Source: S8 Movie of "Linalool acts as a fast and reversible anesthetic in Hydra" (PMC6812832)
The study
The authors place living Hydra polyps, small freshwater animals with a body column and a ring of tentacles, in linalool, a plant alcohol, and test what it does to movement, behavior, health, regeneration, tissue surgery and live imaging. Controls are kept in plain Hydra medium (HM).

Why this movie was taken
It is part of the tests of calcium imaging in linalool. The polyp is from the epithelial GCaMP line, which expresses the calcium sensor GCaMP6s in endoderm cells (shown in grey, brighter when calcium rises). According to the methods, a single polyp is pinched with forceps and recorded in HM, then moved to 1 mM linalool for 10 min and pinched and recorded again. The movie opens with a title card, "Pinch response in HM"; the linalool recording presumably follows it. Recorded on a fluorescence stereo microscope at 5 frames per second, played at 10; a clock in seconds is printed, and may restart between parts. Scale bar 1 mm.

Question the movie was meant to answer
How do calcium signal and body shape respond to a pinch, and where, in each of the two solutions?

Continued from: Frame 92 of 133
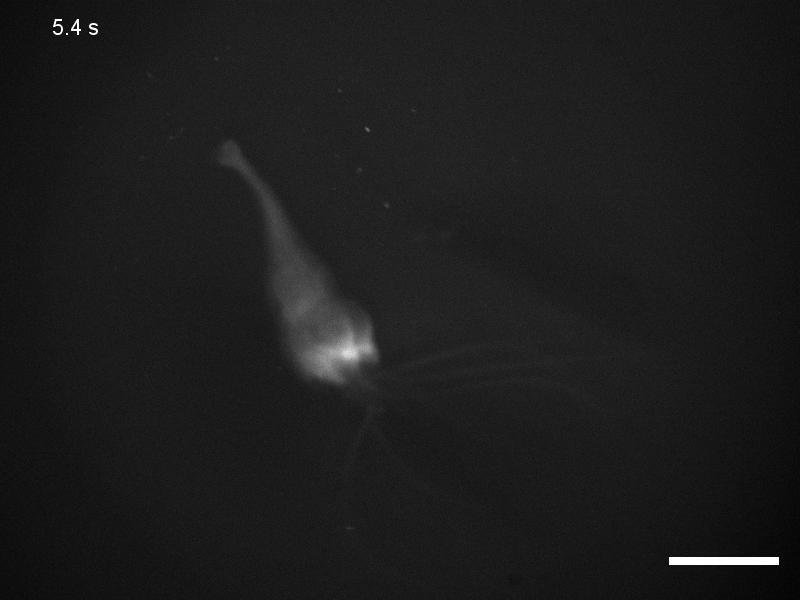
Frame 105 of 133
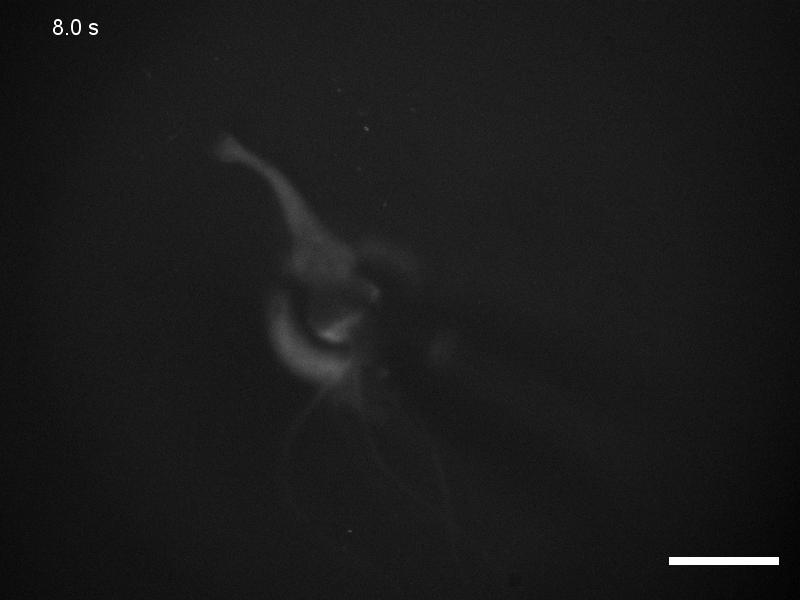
The drugged polyp raises calcium strongly where it was squeezed, but does not pass the excitation down its body. With the forceps gone by 5.8 s, the band across the upper column persists, which rules out reflected metal as its main cause. GCaMP6s then keeps climbing there without a pause: the brightest tissue more than doubles in area between 5.6 and 7.8 s and comes to span the column's width. The lower column and foot remain as dim as before, whereas in HM they lit up within a second.

The contraction also looks local, and it too goes on after release. The stretch from waist to tentacle bases shrinks from about 1.1 to 0.65 mm, drawing the band and head slowly footward, while foot to waist stays near 1.55 mm and the tentacles remain long. Bunching probably adds to the brightness.

Linalool therefore appears to spare local calcium entry and probably local contraction, while impairing nervous or epithelial conduction. Leakage through damaged membranes could also feed the rise. At 8.0 s the forceps return and push the head aside. A smooth bright arc now wraps the tool tip, with tentacles attached at its end, so it may be the bright column wall bent around the tip, or fluorescence reflected by the metal.

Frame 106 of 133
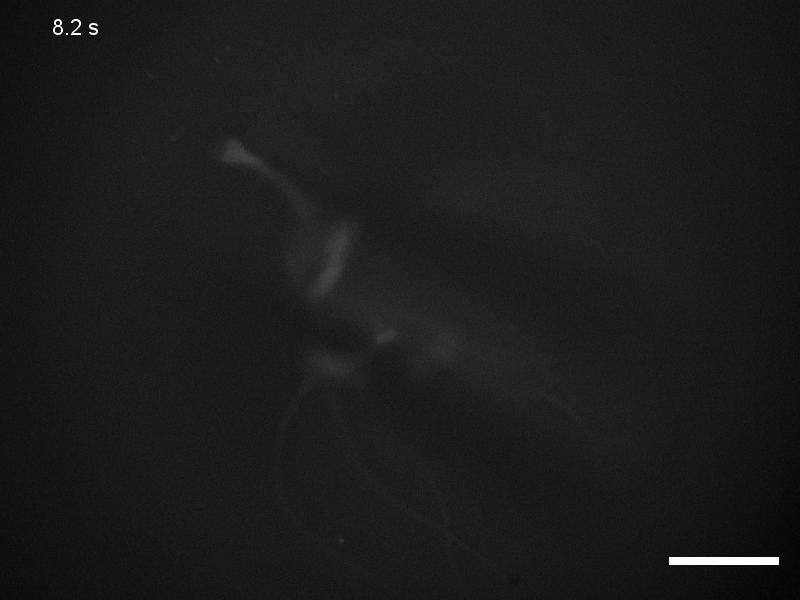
The drugged polyp is being handled again, and 0.2 s later it still shows no column-wide excitation. The distance from foot to tentacle bases is about 2.2 mm, close to its value before the forceps returned, the foot barely moves, and the tentacles remain long, some over 2 mm. There is no sign of the lengthwise fibres drawing the head footward as they did in HM.

The arc around the tool tip has vanished within one frame, so its shape came from the tool's position, as bent or partly covered tissue or as a reflection, and not from a calcium wave. A new straight, bright bar now crosses the swelling about 1.3 mm from the foot. It is probably another reflection, or tissue pressed against the metal, since it appears abruptly beside the tool's shadow; a second local calcium rise cannot be excluded until the tool leaves. The high-calcium band itself is hidden.

The lower column looks thinner and stays dim. It may be passively stretched, or partly shaded by the tool, which also darkens the scene, so GCaMP6s brightness is not comparable with 8.0 s.

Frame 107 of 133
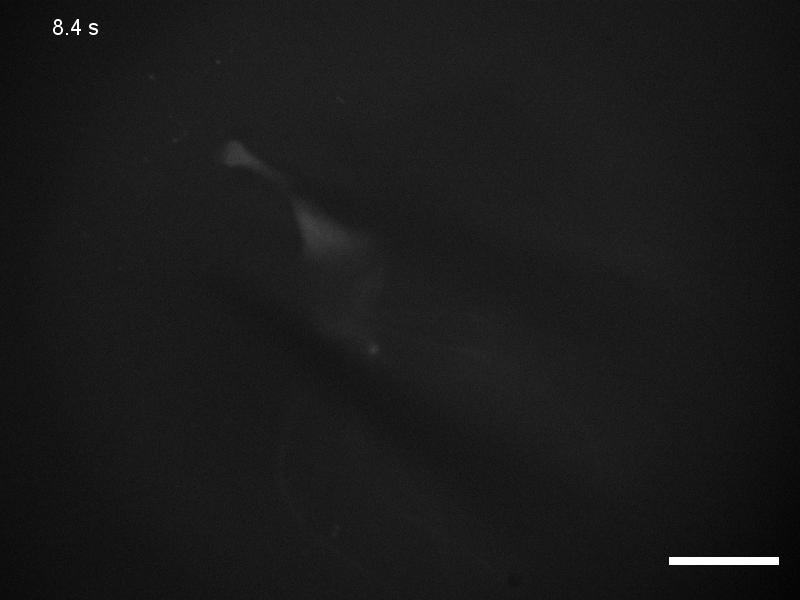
The drugged polyp is probably caught between the forceps arms, and the part of its column still in view shows no spread of excitation to the foot. One dark arm appears to cross the lower column about 0.6–0.7 mm from the foot, and the other lies over the head region. The swelling exposed between them has become a bright wedge tapering toward the foot. Squeezed or partly covered tissue would take this shape, so the taper need not be contraction of circular fibres.

The straight bar is gone after 0.2 s, which favours a reflection or briefly pressed tissue over a sustained calcium rise. The wedge might include a new local GCaMP6s response, but compression and reflected light could also brighten it; its persistence after release will be the test.

The foot holds its place without clear brightening, and the visible tentacles remain long. Column length cannot be judged while the tentacle bases are hidden.

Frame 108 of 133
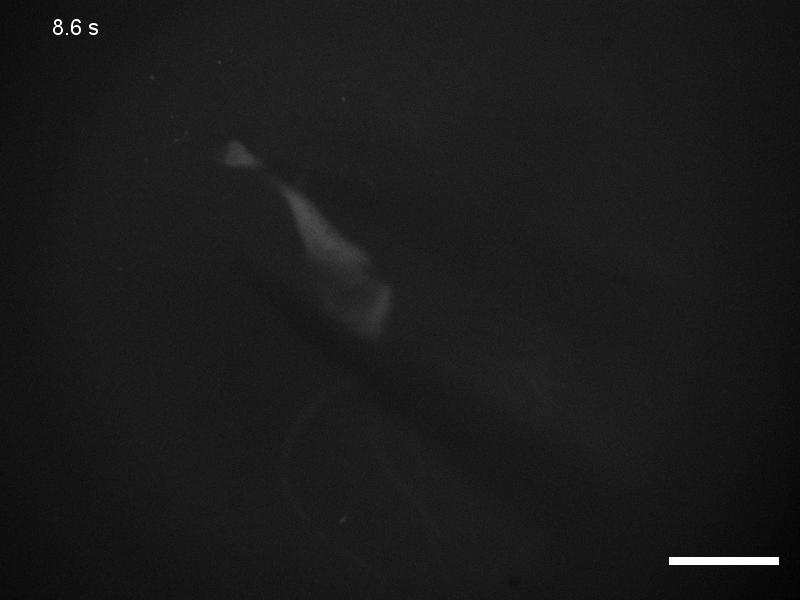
The drugged polyp still shows no excitation reaching its foot while the forceps handle it. The foot holds its place and does not clearly brighten. The shoulder where the wedge ends, if it is the old waist, lies about 1.5 mm from the foot as before, so the lengthwise fibres of the lower column have not shortened it. The visible looping tentacle remains long.

The wedge lengthens within 0.2 s, and the dark gap moves closer to the foot, to about 0.4 mm. This change favours squeezing and partial covering by the tool over contraction of circular fibres.

The upper column beyond the wedge is clearer again, with a bright outer edge about 1.9 mm from the foot. That lies within the earlier calcium band, so it may be the same high-calcium tissue partly uncovered, though a fold could also brighten it. The mouth spot is no longer visible, probably covered by the other arm, so total length cannot be judged.

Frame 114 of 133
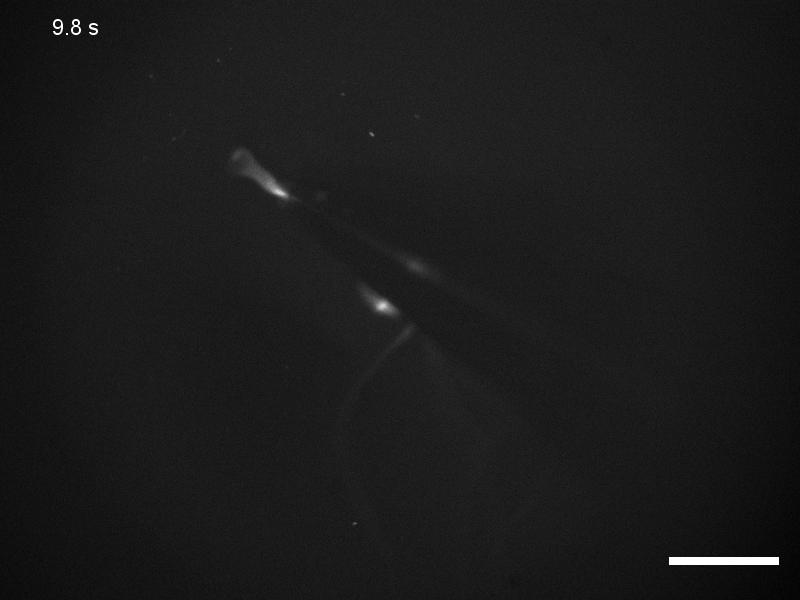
The drugged polyp's upper column still holds a strong calcium signal that does not recruit the rest of the animal. When the tool uncovers it at 9.0 s, the tissue about 1.9 mm from the foot is bright. GCaMP6s there then saturates to 9.6 s, next to the tentacle bases, while the lower column stays dim. This position matches the earlier squeezed band, so the rise has lasted over three seconds. Further squeezing may have boosted it, though uncovering and bunched tissue would also brighten it.

Foot to tentacle bases remains about 2.2 mm and the tentacles stay long, so the lengthwise fibres have not shortened the column further. The wedge fades and narrows, which argues against a sustained response there. The outer edge I linked to the calcium band now lies across a dark tool arm from its bright part and runs on into the rim of the column, so it is probably the far side of the same tissue, with the arm hiding the middle.

At 9.8 s, as the forceps close in, the lower column brightens about 0.5 mm from the foot. This may be a new local pinch response, but compression or reflection could mimic it; persistence after release will tell.

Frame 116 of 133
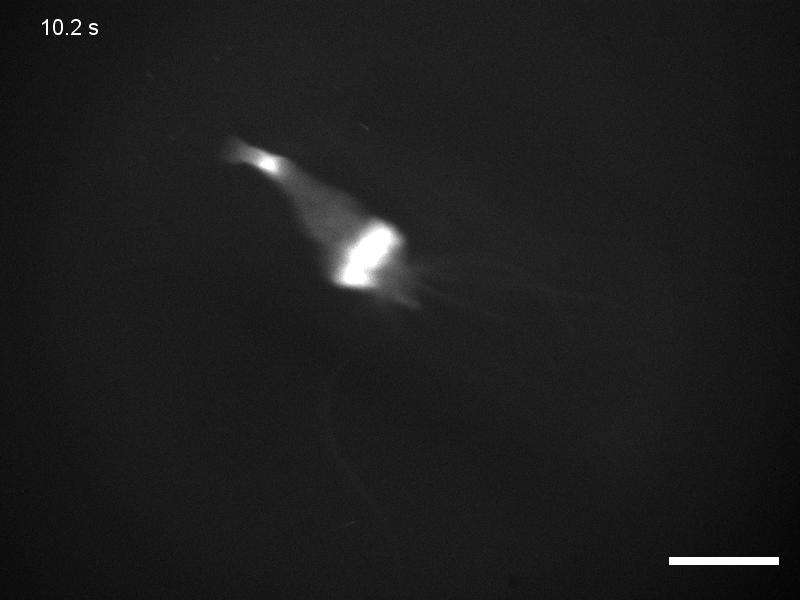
The drugged polyp now carries two separate regions of high endodermal calcium, apparently one for each place it was squeezed, without exciting the tissue between them. As the forceps leave the lower column, the spot seen at 9.8 s persists about 0.4 mm from the foot and saturates by 10.2 s. This supports a local pinch response, although narrowed tissue may add brightness and 0.2 s is too short to exclude later spread.

The upper band now spans the full column width. The mid-column springs back wide but stays close to its resting brightness, so linalool probably leaves squeezed cells able to raise calcium while impairing conduction.

The column has also shortened. Foot to tentacle bases falls from about 2.2 to 1.8–1.9 mm, and the upper band lies about 1.6 mm from the foot, down from 1.9 mm. This time the loss is mostly in the lower column, where foot to waist drops from about 1.55 to 1.3 mm, so the newly pinched stretch is probably contracting or has been pushed together. Motion blur limits the measurement. The visible tentacles stay long, with no HM-like collapse.

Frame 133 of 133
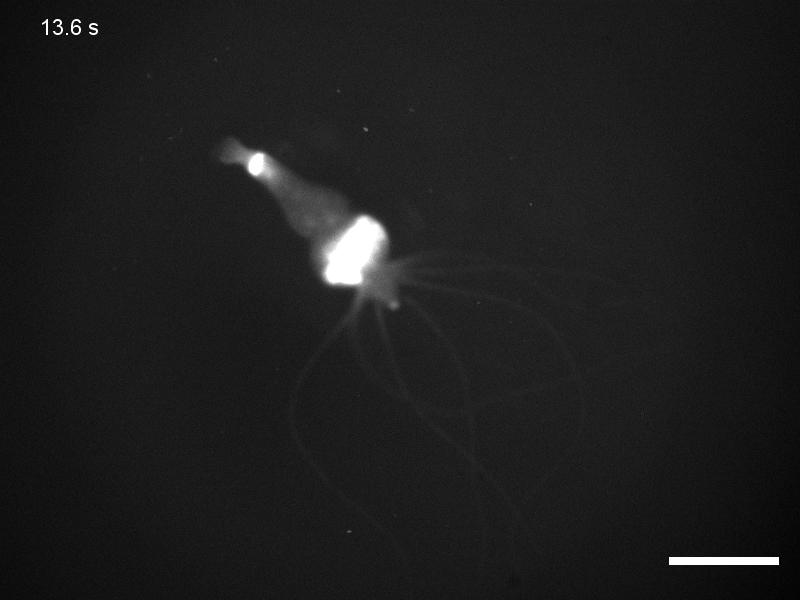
The drugged polyp keeps its calcium response confined to the two squeezed regions and their margins for more than three seconds after the second release. Both bands stay saturated. The lower one first narrows a little, then from about 12 s its headward edge creeps up the column by about 0.1 mm, while its footward edge stays put. The upper band thickens by a similar amount, mostly toward the foot. The edges are below saturation and the column length is steady, so this is probably real, slow spread to neighbouring cells, under 0.1 mm per second. In HM most of the column was recruited in about half a second. The mid-column between the bands stays near its resting signal, and the foot and head stay dim. Because a pinch near the foot also stays local, the difference in grip site becomes a weaker explanation.

The column holds at about 1.8 mm from foot to tentacle bases, does not ball up, and the tentacles remain long. Cells at the pinches can probably still raise calcium and contract, while fast nervous or epithelial conduction is impaired. Membrane leakage could sustain the signal, with calcium or messengers leaking slowly to neighbours, and fatigue from the first pinch remains possible. Ectodermal and nerve activity are unseen, and the record ends before recovery.

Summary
Hydra's body wall couples epithelial excitation to muscle: from other work, lengthwise ectodermal fibres shorten the column, and nerve nets and gap junctions coordinate them. GCaMP6s here reports endodermal calcium only.

In HM, the polyp rested at about 3.4 mm and ignored early jolts, while mid-column patches slowly brightened by about a quarter. The forceps crossed the lower column from 3.8 s and probably gripped it by 5.0 s; calcium then rose along most of the column by 5.4 s. The column halved in length by about 6 s and balled up by 7 s. Its signal then declined until 9.2 s, when a second, weaker pulse coincided with contraction of some tentacles (9.4–10.6 s). Calcium was still high when this part ended.

In linalool (clock restarted), the same polyp began relaxed, about 2.8 mm long and dim. A first contact at about 3.6 s gave no clear calcium surge. After a second, at about 5.2–5.4 s, calcium kept climbing in an upper-column band. Handling near the foot at about 9.8 s added a second band. At 13.6 s both persisted, with near-resting tissue between them. The column had shortened to about 1.8 mm, but the tentacles stayed long.

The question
The movie answers the question clearly for where calcium rises, but only partly for mechanism. In HM, a pinch raises calcium along nearly the whole column, and the body collapses into a ball (frames 33–46). In linalool, calcium rises strongly only around the squeezed sites, while foot, mid-column and head stay dim (frames 105, 116, 133). Shortening is incomplete and comes in two local steps: first the stretch around the upper band (about 1.1 to 0.65 mm), then the lower column after the pinch there (about 1.55 to 1.25 mm from foot to waist).

This fits preserved local responses with impaired nervous or epithelial conduction. A companion movie of the study suggests an epithelial action: a nerve-free polyp halves in length when pinched in HM but hardly shortens in linalool. Nerve effects may add to this in normal animals. One polyp, a fixed treatment order, uneven grips, saturation and no washout limit the conclusion.

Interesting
1. The pinched bands in linalool last (over 8 s for the upper one) and their edges creep outward by about 0.1 mm (frames 92–133), far slower than the HM spread. They could reflect membrane damage, calcium-store release or slow cell-to-cell signalling once fast conduction is lost. Persistence is clear; the creep is small but seen at unsaturated edges. A dye-exclusion test, calcium-free medium and gap-junction blockers would help separate these causes.

2. The first contact in linalool gives no clear calcium surge, whereas the second leaves a lasting one (frames 82–105). The response may need a threshold force, or the cells may be sensitised. I have low confidence, because the tool may only have covered the tissue the first time. Calibrated single and repeated presses, with and without linalool, would test this.

3. Tentacles in HM stay long through the first column contraction and shorten about 4 s later, with a second column pulse (frame 59). They may need repeated excitation, or belong to a partly separate circuit. The coincidence is clear, but the second pulse may be spontaneous. Repeated pinches, unpinched controls and neuronal calcium imaging would show whether it is reproducible.

